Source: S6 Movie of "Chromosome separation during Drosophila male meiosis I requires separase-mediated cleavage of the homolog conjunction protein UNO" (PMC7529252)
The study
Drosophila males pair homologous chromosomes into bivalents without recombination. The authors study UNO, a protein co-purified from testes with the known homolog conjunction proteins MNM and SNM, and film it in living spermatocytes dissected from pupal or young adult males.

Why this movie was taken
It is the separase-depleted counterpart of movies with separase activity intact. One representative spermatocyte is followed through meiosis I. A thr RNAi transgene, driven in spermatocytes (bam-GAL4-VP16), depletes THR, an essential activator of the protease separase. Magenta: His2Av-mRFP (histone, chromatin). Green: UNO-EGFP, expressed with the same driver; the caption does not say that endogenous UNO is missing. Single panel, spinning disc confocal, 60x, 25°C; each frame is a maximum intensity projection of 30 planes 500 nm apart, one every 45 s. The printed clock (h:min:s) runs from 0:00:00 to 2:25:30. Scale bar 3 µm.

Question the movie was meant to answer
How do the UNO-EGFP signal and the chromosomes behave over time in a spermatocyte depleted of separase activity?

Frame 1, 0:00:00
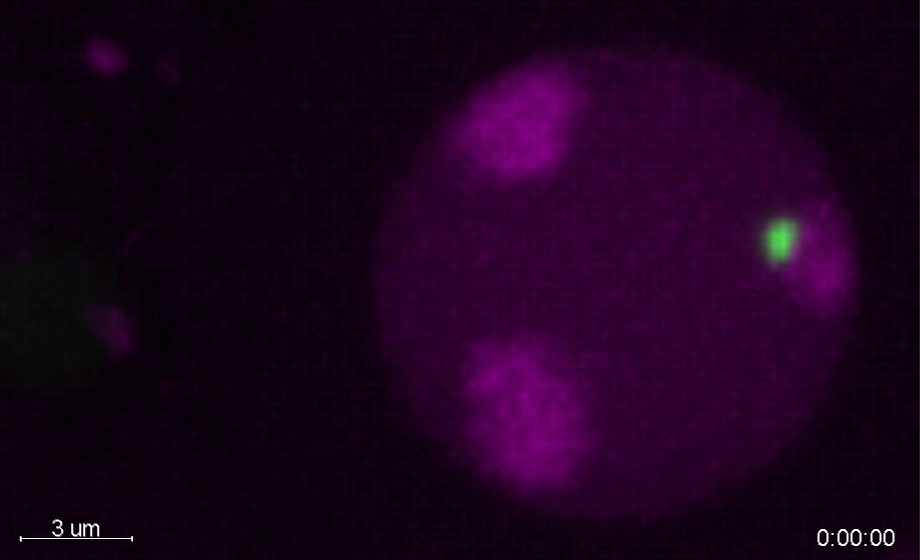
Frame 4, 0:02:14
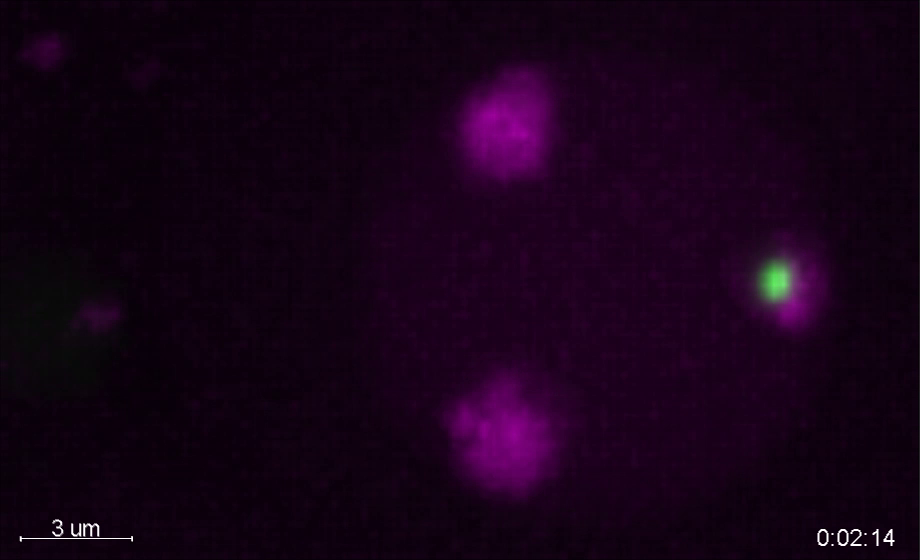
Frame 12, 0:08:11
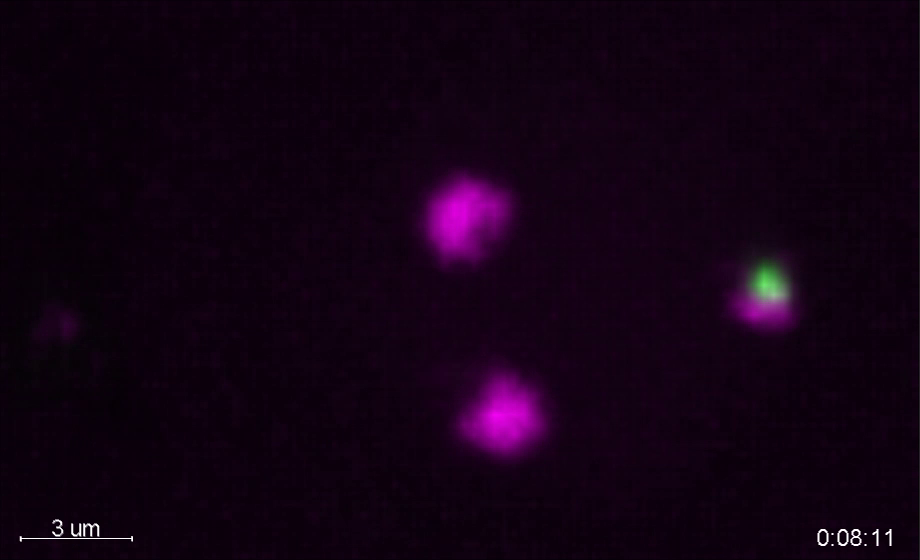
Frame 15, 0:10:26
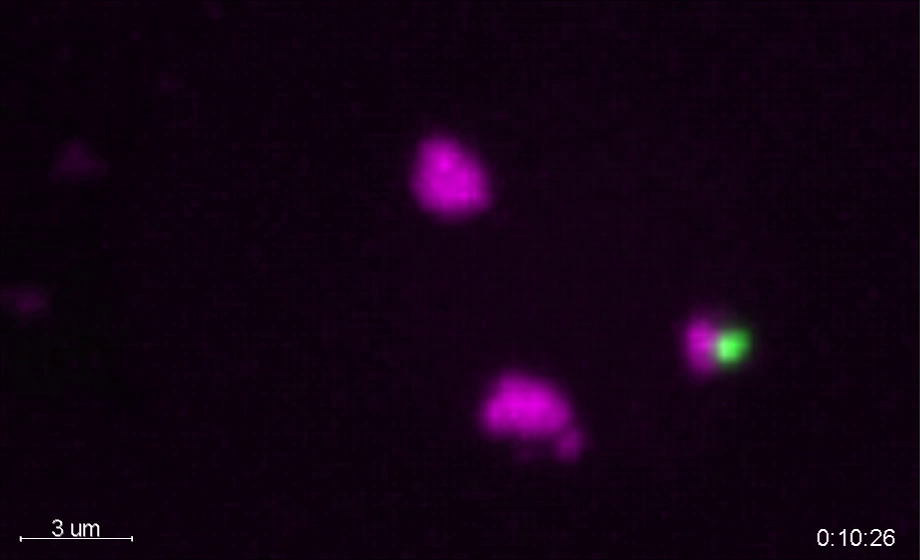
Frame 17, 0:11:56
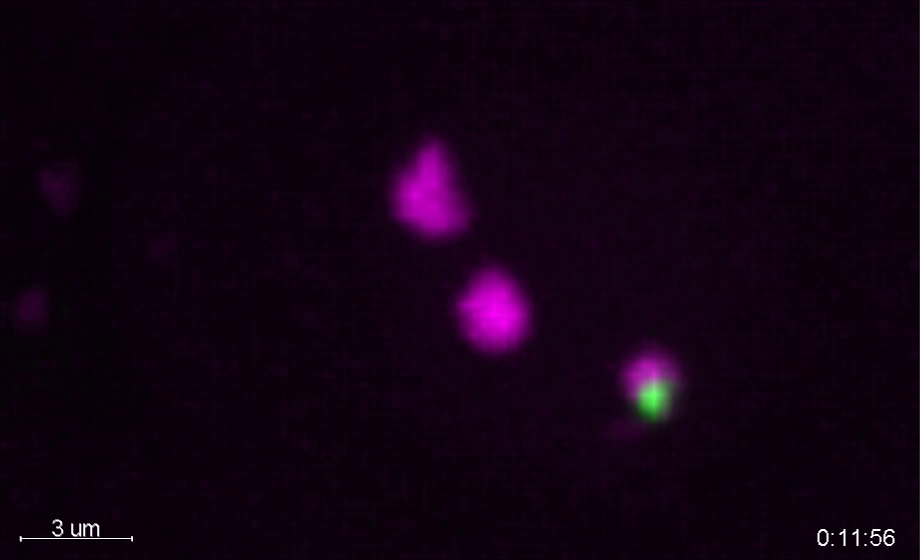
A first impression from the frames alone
UNO survives attempted anaphase, decondensation, furrowing and nuclear reassembly as one undivided spot. Seen: the single bright UNO-EGFP spot is present from prophase (0:00:00) through the anaphase attempt (0:38-0:41), the chromatin bridge and two interphase-like nuclei to 2:25:30, changing shape but never vanishing or splitting into two. The notes report only modest changes in total signal, and loss at anaphase onset in the separase-active companion movie. Inference: mitotic exit, falling CDK1 activity, chromatin decondensation and nuclear rebuilding are not enough to remove UNO when THR is depleted, so removal needs separase activity, directly or indirectly. This answers the movie's question. The less expected part is how long UNO lasts after exit, about 100 min.

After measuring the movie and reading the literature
Chromosome glue persists when its cutting enzyme fails
In the one filmed fly sperm-precursor cell with depleted separase activity, the bright dot of the homolog-linking protein UNO stays as one dot through the failed division and for about 100 minutes afterwards, which is what the source paper itself reports and plots.

In Drosophila males, UNO, MNM and SNM hold homologs together until anaphase I. The first reader noted that with separase activity depleted the bright UNO-EGFP spot stays as one dot through failed anaphase, furrowing and nuclear re-formation, for about 100 minutes, and inferred that removing UNO needs separase.

Limits first. This is one thr RNAi cell, and no second such movie is offered. Raw stacks, knockdown level, UNO turnover and TEV-cleavable UNO in THR-depleted cells could not be tested here.

The observation is right. In 195 of 195 frames there is exactly one green object. It is one component at half maximum, 0.78 to 1.12 um long, although 8 frames show two lobes within it. It stretches briefly during the failed anaphase and is compact again in the larger nucleus. Projected signal dips to 0.76 of its start and ends near 0.91, with saturated pixels in 52 frames, so these are not protein amounts. Faint specks visible early are not seen clearly apart from the main dot from frame 28. My search could not detect them even early, so the finding covers only the main dot.

The controls agree. With separase active, the dot is lost at anaphase in 2 of 2 movies; in S4, the same uno+ background, its peak falls from 252 to 12 in two frames. In S2 it divides into two fading pieces on separating chromosomes, which the same detector finds. With the UNO cleavage site mutated and no other UNO, the dot persists in 2 of 2 movies, S7 and S8; one S7 frame shows a small satellite piece. S10 ends too early to tell.

The inference is therefore supported. The movie alone shows only persistence under thr RNAi. That cleavage is the missing step comes from the site mutant, the S2R+ assay in Fig 6 and TEV cleavage, which removes the dot and releases homologs before meiosis I. CDK1 activity was not measured.

The paper already says this. Its text reports a single strong dot through interkinesis. Fig 5B runs to 2:08:15, and Fig 5C plots two cells to about 146 min, falling slowly to about 65% in tracked 3D surfaces. The cause of that slow fall is untested. The duration was also foreseeable: without THR, the MNM spot persisted through exit in 76 live cells, and MNM/SNM spots lasted to sperm tail elongation.

The finding is real and well explained. It is the movie's stated result, and nothing in it remains as new.

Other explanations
(1) THR depletion blocks exit, so UNO lacks an exit signal: about 2%. The cell decondenses, furrows and re-forms nuclei, and PMC4847790 argues against premature exit and spindle or kinetochore faults. (2) Failed segregation itself keeps UNO: about 2%. Not separable in this movie, and non-cleavable UNO also blocks segregation. Loss of TEV-cleaved UNO before MI shows cleavage can act without segregation. (3) Overexpressed UNO-EGFP forms an inert aggregate: about 1%. The same bam-driven UNO-EGFP vanishes in S4 (1 of 1 cell), and SNM and MNM-EGFP also persist without THR. (4) New UNO-EGFP replenishes a turning-over dot: untested; compatible with, not instead of, missing cleavage. (5) Display, focus or saturation: excluded for the dot's presence; it may explain the dip to 0.76 and recovery.

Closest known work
PMC7529252 (source, opened): same movie, same result, same conclusion. Nothing is left as new. PMC4847790 (opened): MNM-EGFP/SNM after THR depletion; spot lost in 18 control cells, persists through exit in 76 live cells, present in 209 telophase I spermatocytes and up to sperm tail elongation; differs in the protein followed. PMC9767379 (opened): TEV-site UNO persists without TEV; with TEV dot and conjunction are lost; differs in being separase-active, with TEV acting before MI. PMC6538143, PMC9612826, PMC9359577: search hits only, not opened.

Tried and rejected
Split of the dot: 8 frames have two local maxima but one half-maximum component; rejected. In S7 one frame of 116 (63) has a 39 px piece beside a 505 px one; S8 has none in 121. Late rise of projected signal (after frame 142) as new UNO: not supported; one of the two 3D traces has only a small bump. Automatic search for weak dots: failed as a test, since it missed specks visible at 12x gain. S7/S8 integrated curves vary from 0.81 to 2.15 and 0.94 to 2.05 of their dim first frames, so only presence of the dot is used. S10 repeats 2-3 are gain-enhanced and not comparable.

